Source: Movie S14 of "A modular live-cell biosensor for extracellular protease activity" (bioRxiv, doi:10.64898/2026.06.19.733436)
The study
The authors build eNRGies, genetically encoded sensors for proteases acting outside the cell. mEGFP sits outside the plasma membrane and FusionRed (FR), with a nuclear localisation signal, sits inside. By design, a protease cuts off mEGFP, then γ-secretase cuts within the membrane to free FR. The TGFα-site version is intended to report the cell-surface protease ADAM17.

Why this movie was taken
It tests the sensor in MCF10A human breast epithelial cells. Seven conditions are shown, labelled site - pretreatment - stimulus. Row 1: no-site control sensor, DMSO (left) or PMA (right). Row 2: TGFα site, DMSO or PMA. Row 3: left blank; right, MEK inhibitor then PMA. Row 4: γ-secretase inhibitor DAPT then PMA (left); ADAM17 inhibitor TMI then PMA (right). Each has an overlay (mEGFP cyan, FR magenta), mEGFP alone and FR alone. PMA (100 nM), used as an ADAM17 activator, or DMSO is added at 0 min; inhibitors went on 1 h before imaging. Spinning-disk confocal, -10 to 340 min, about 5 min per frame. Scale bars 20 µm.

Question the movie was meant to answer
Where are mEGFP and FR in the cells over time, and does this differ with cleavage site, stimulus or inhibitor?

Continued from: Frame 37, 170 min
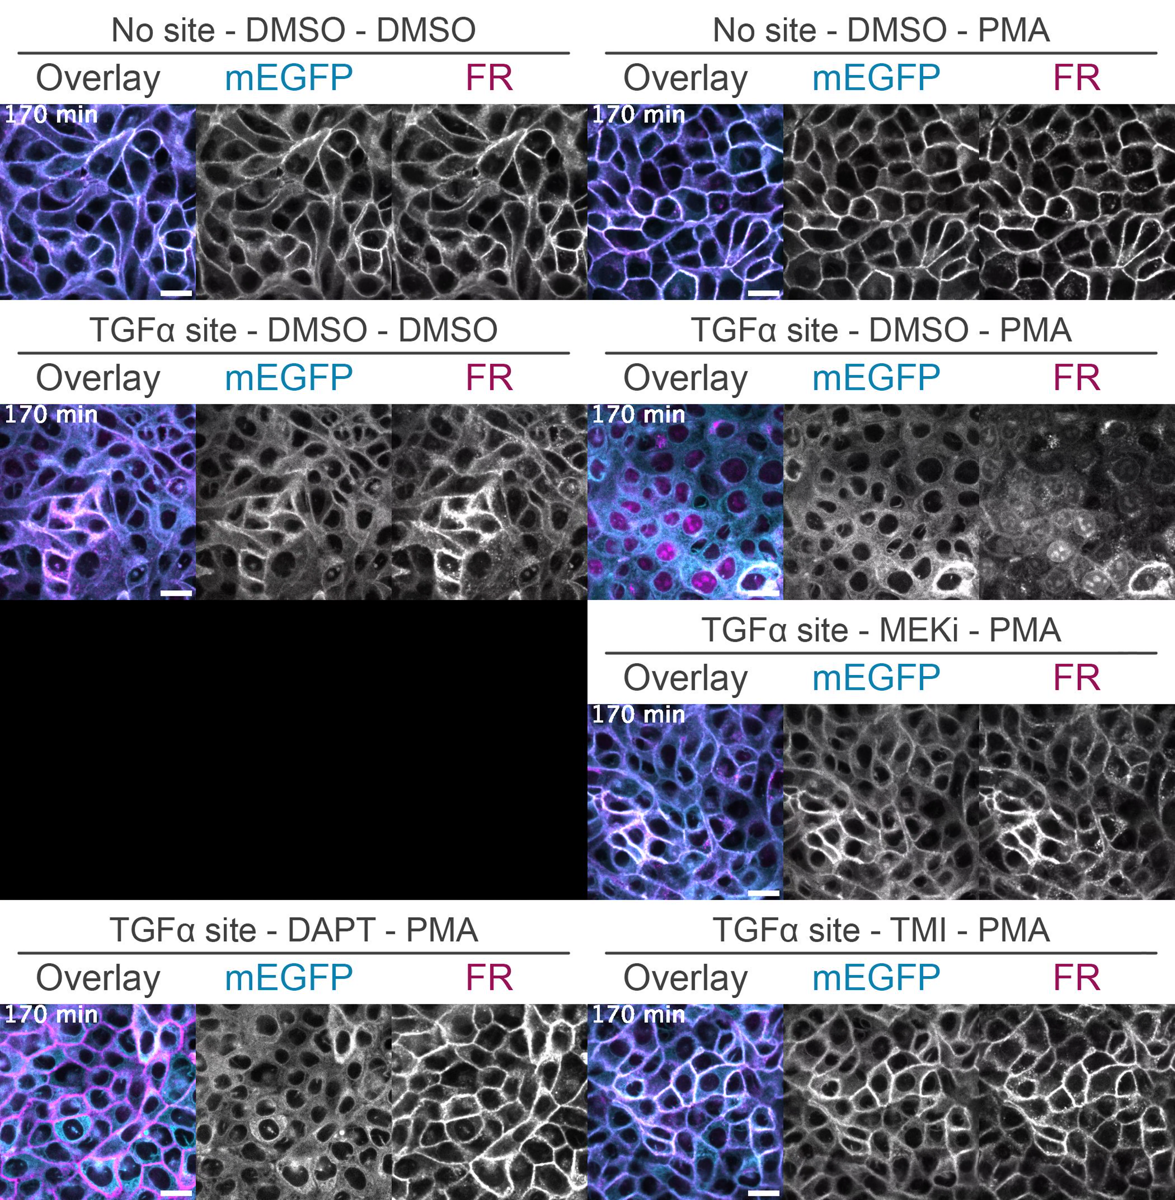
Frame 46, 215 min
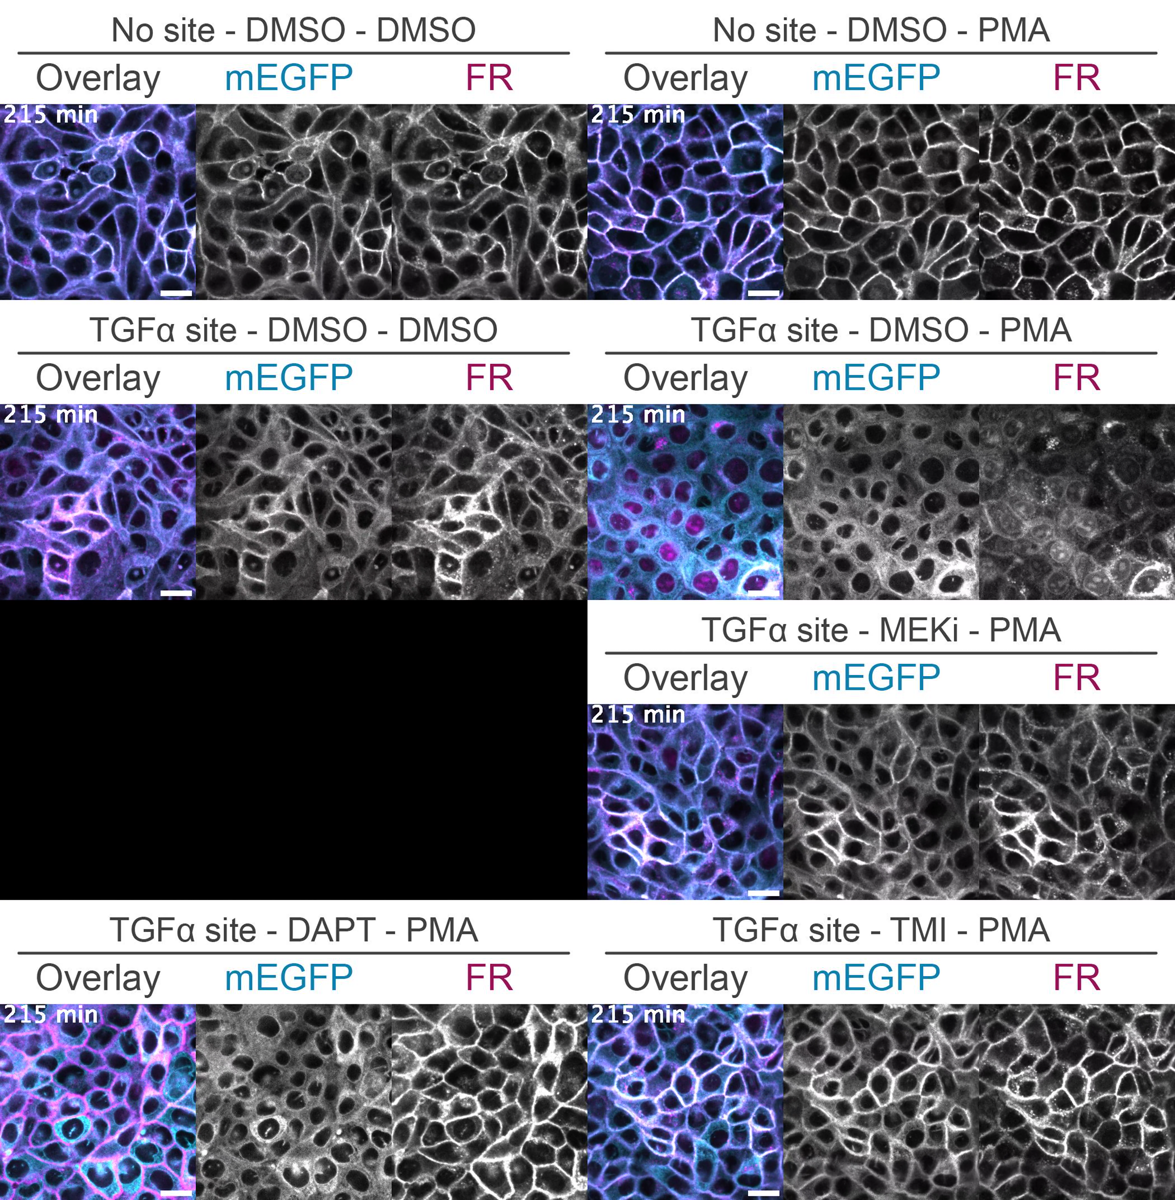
Three neighbouring cells in the no-site DMSO sheet divide in quick succession. They lose their dark nuclei and round up, then split into pairs at about 180, 195 and 210-215 minutes. Rounding opens gaps crossed by thin membrane strands, probably retraction fibres that keep dividing cells tied to their neighbours. mEGFP and FR stay together on the surfaces of these cells throughout. Neither mitotic rounding nor nuclear breakdown therefore visibly separates the labels when the cleavage site is absent, as expected for FR tethered to the membrane.

The PMA-treated TGFα-site cells stay in the low-output state as nuclear FR dims a little further. Their mEGFP haze brightens slowly, and a few thin FR borders are faintly visible between lower, stronger expressors. The strongest expressor keeps a bright FR edge, while mEGFP fills more of its interior.

In DAPT-treated cells, the strong expressor near the top edge loses more of its mEGFP outline while FR remains at the border. FR elsewhere still rises modestly, although many borders are now too bright for further gain to show, so stub build-up has not clearly levelled off. mEGFP is brightening inside several of these cells, probably as newly made sensor.

MEK-inhibited and TMI-treated cells keep both labels at their borders.

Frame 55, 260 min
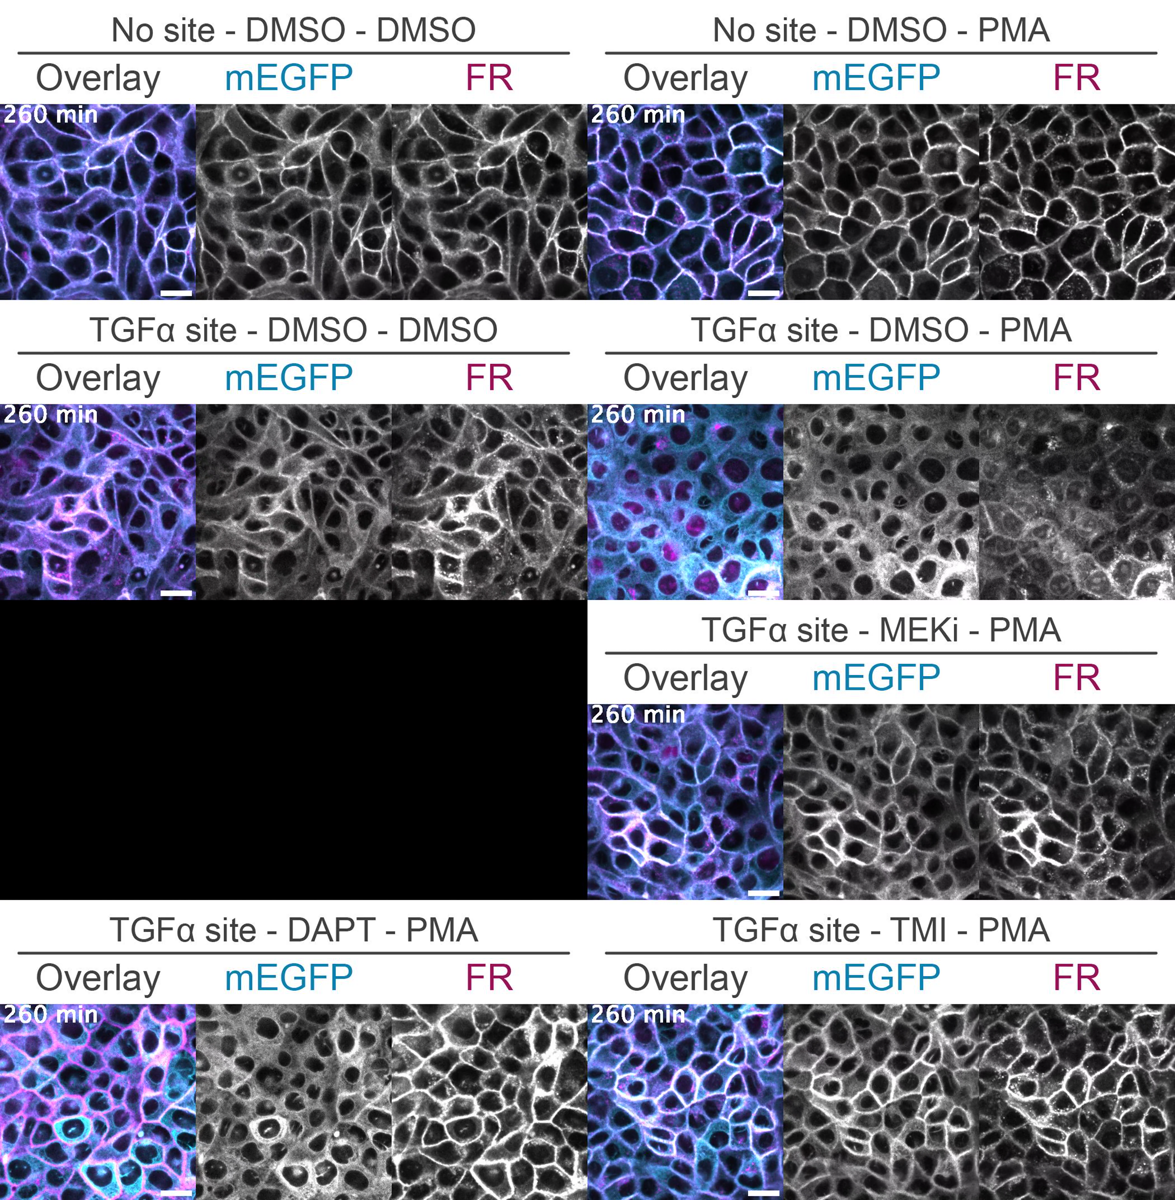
The newly divided cells in the no-site DMSO sheet are spreading back into the epithelium: their dark nuclei re-form, the gaps left by rounding shrink, and the daughters meet their neighbours along continuous borders by about 255-260 minutes. They probably rebuild adhesions along the strands that spanned the gaps. mEGFP and FR stay together as contacts re-form, so neither division nor regaining a neighbour visibly cuts the sensor.

Some PMA-treated TGFα-site cells are starting to regain surface sensor. Between about 230 and 260 minutes FR borders, then fainter mEGFP borders, become visible around a few of the lower, stronger expressors. The mEGFP haze keeps brightening, so more sensor is probably reaching the surface than is being cut there. Most weaker neighbours still lack outlines, and nuclear FR is a little weaker. The strongest expressor keeps an FR edge as it drifts toward the corner of the field.

DAPT-treated cells keep strong FR borders. mEGFP is still mainly inside but has brightened, with a few mEGFP borders showing between strong expressors. TMI-treated and most MEK-inhibited cells keep both labels at their borders. Faint FR in a few nuclei of MEK-inhibited and TGFα-site DMSO cells has not generally risen relative to the cytoplasm, so it gives no clear sign of growing basal cleavage.

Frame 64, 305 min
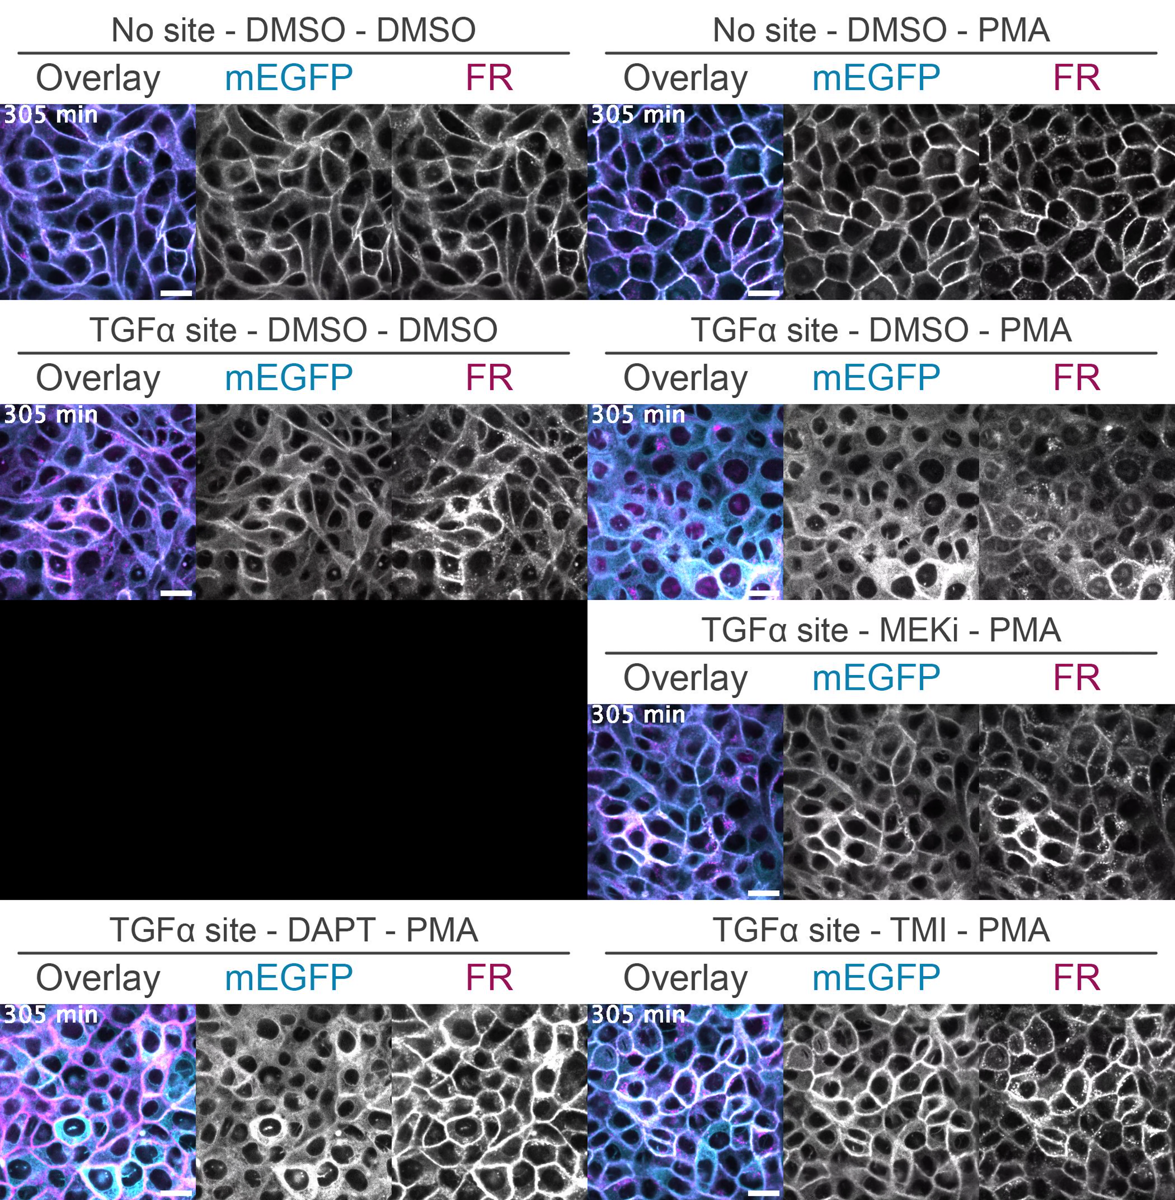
The PMA-treated TGFα-site cells continue to regain surface sensor. Thin borders strengthen in FR, and more faintly in mEGFP, between stronger expressors in the lower part of the field, while many neighbours remain without clear outlines. Delivery probably now exceeds cutting in these cells. In HEK293 and HeLa cells, PMA first raises surface ADAM17, then drives its internalisation and degradation, and in HEK293 cells shedding was undetectable at six hours (PMC5059621), so the same loss may be beginning here. Rising sensor production could also contribute, because the mEGFP haze has brightened, and a small focal shift could expose borders. Nuclear FR is back near its pre-PMA level, so there is no second release wave.

DAPT-treated cells show a similar but limited mEGFP return. Haze inside the cells is brighter, and mEGFP lines some borders between strong expressors, though most borders remain FR-rich with little mEGFP. A decline in ADAM17 activity could therefore be shared by both fields.

MEK-inhibited and TMI-treated cells keep both labels at their borders. FR puncta have increased under TMI and, more modestly, with MEK inhibition and in control sheets, so they are not specific to a block. They are probably endocytosed sensor in endosomes or lysosomes, where FR would outlast acid-quenched mEGFP. The no-site DMSO sheet remains closed.

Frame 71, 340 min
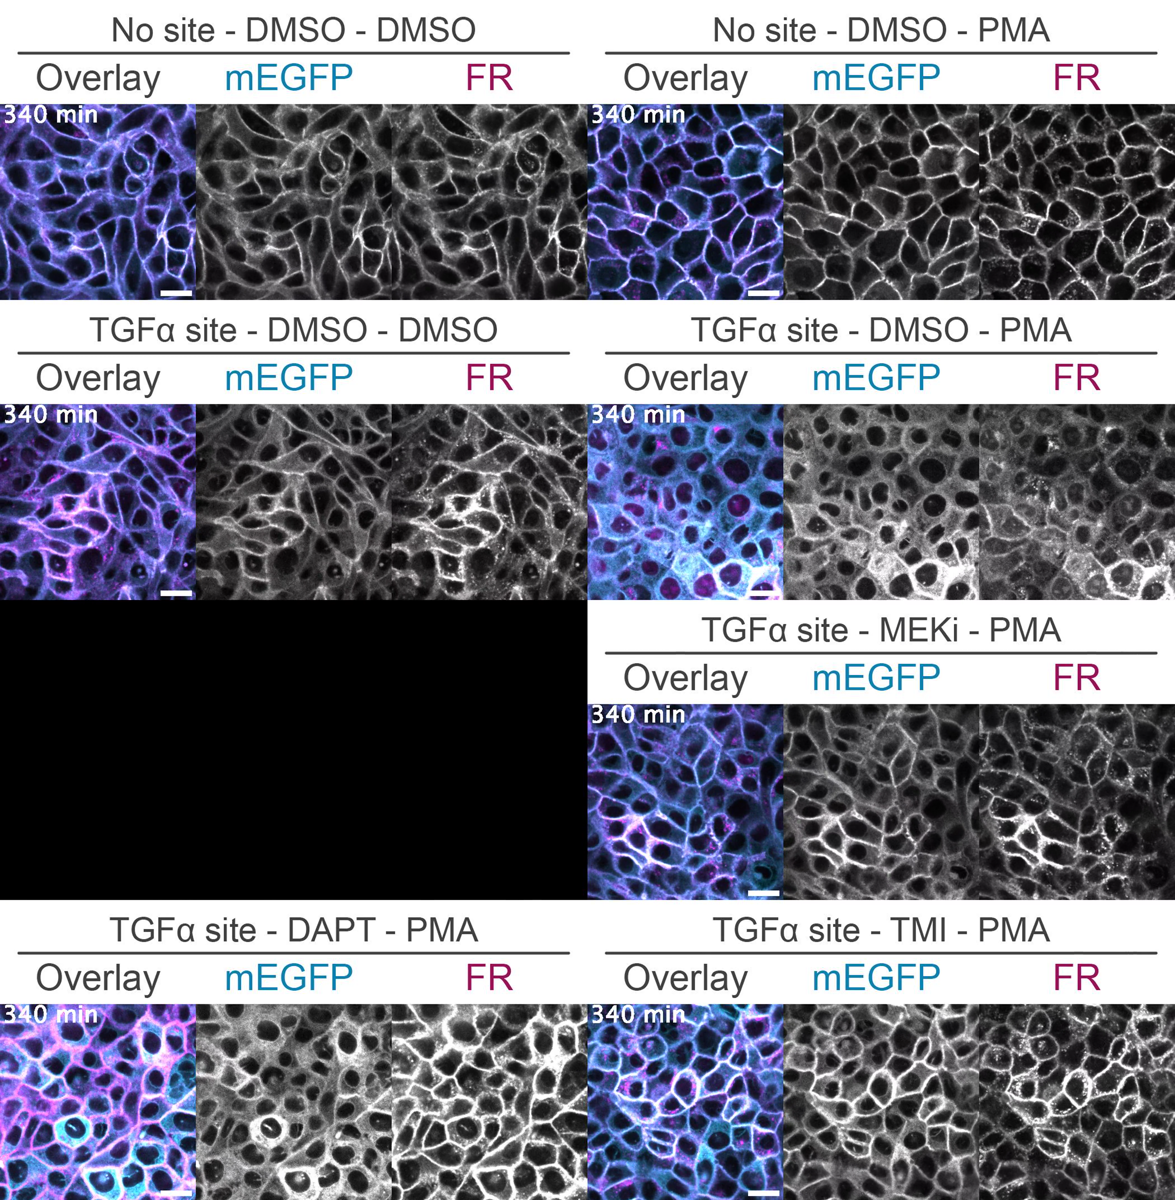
The PMA-treated TGFα-site cells continue to regain surface sensor. FR and mEGFP borders become clearer together between the lower, stronger expressors, and the cell next to the strongest one now has a bright edge in both channels. Delivery probably exceeds cutting in these cells, although many weaker neighbours still lack clear outlines and a focal shift could contribute. Nuclear FR stays near its pre-PMA level, with no second wave of release.

DAPT-treated cells are also regaining mEGFP at more of their borders, on top of persistent FR-rich stubs. This parallel return makes weaker ADAM17 cutting more likely than a γ-secretase effect, though increased sensor production could do the same. TMI-treated borders are strong in both labels and MEK-inhibited cells keep both, alongside FR puncta, so both blocks last to the end.

In the no-site DMSO sheet, another cell divides at about 325 minutes. After its nucleus fades it splits into a teardrop-shaped and a small round daughter, pressed against their neighbours. Both labels stay together on the daughters' surfaces, as in the earlier divisions. Across the movie, strong nuclear FR release occurs only with the TGFα site and PMA, and is prevented by inhibiting MEK, ADAM17 or γ-secretase.

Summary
The sensor spans the MCF10A plasma membrane, with mEGFP outside and FR inside. Before PMA, both outlined the borders. In TGFα-site cells given PMA alone, nuclear FR appeared by about 10-15 minutes, peaked at about 45-70, and faded slowly from about 80 to near its starting level by 300, while nuclei stayed dark for mEGFP. The fade probably reflects loss of stored surface sensor and FR turnover. Surface mEGFP and FR fell from most borders by 80 minutes. From about 230-260 minutes, both labels partly returned to stronger expressors' borders.

DAPT separated the two cuts: mEGFP faded from most borders mainly after 50 minutes, while FR stayed and strengthened there, as expected for uncleared stubs. mEGFP partly returned late. TMI kept both labels at the surface, where both increased, and MEK inhibition mostly kept both too. No-site cells kept the labels together despite PMA, which sharpened their borders. In the DMSO sheet, the labels also stayed together through three neighbouring divisions at about 180-215 minutes, closure of the resulting gaps by 260, and a fourth division at about 325.

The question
The movie answers it clearly for location. Uncut sensor keeps mEGFP and FR at cell borders (-10 minutes, and the controls throughout). With the TGFα site and PMA, FR enters nuclei (35 minutes) and mEGFP leaves most borders (80-170). DAPT leaves FR-rich, mEGFP-poor borders (80 to about 260); TMI retains both, and MEK inhibition mostly does. The pattern therefore depends on site, stimulus and inhibitor.

It answers mechanism only partly. ADAM17 and γ-secretase are inferred from inhibitors that may have other targets, released mEGFP is not tracked, and each condition is one field. Inhibitor controls without PMA are also absent.

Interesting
1. Surface sensor recovers under PMA both alone (from about 230-260 minutes) and with DAPT (some borders from about 260, more by 320-340). In HEK293 and HeLa cells, PMA depletes mature ADAM17 within hours (PMC5059621), which would fit. Yet mEGFP haze also brightens in both fields, so rising sensor production may contribute. Confidence is moderate, since focus could contribute. Re-adding PMA while measuring surface ADAM17 and sensor synthesis would test this.

2. Unstimulated TGFα-site cells gain about 60% in FR over the movie, while no-site cells do not. Their mEGFP loss resembles that of no-site DMSO cells, so bleaching may explain it, and nuclear FR does not rise relative to cytoplasm. Basal cutting may be slowing, leaving sensor at the surface long enough for FR to mature. Confidence is low. TMI or DAPT without PMA, in both sensors, would test it.

3. DAPT-treated borders still hold mEGFP at 35 minutes, when PMA-alone nuclei already contain FR. DAPT may enlarge the surface pool or delay the first cut, or early nuclear FR may simply be easier to detect. Confidence is low. Timed surface-mEGFP and medium assays, with and without DAPT, would distinguish these.

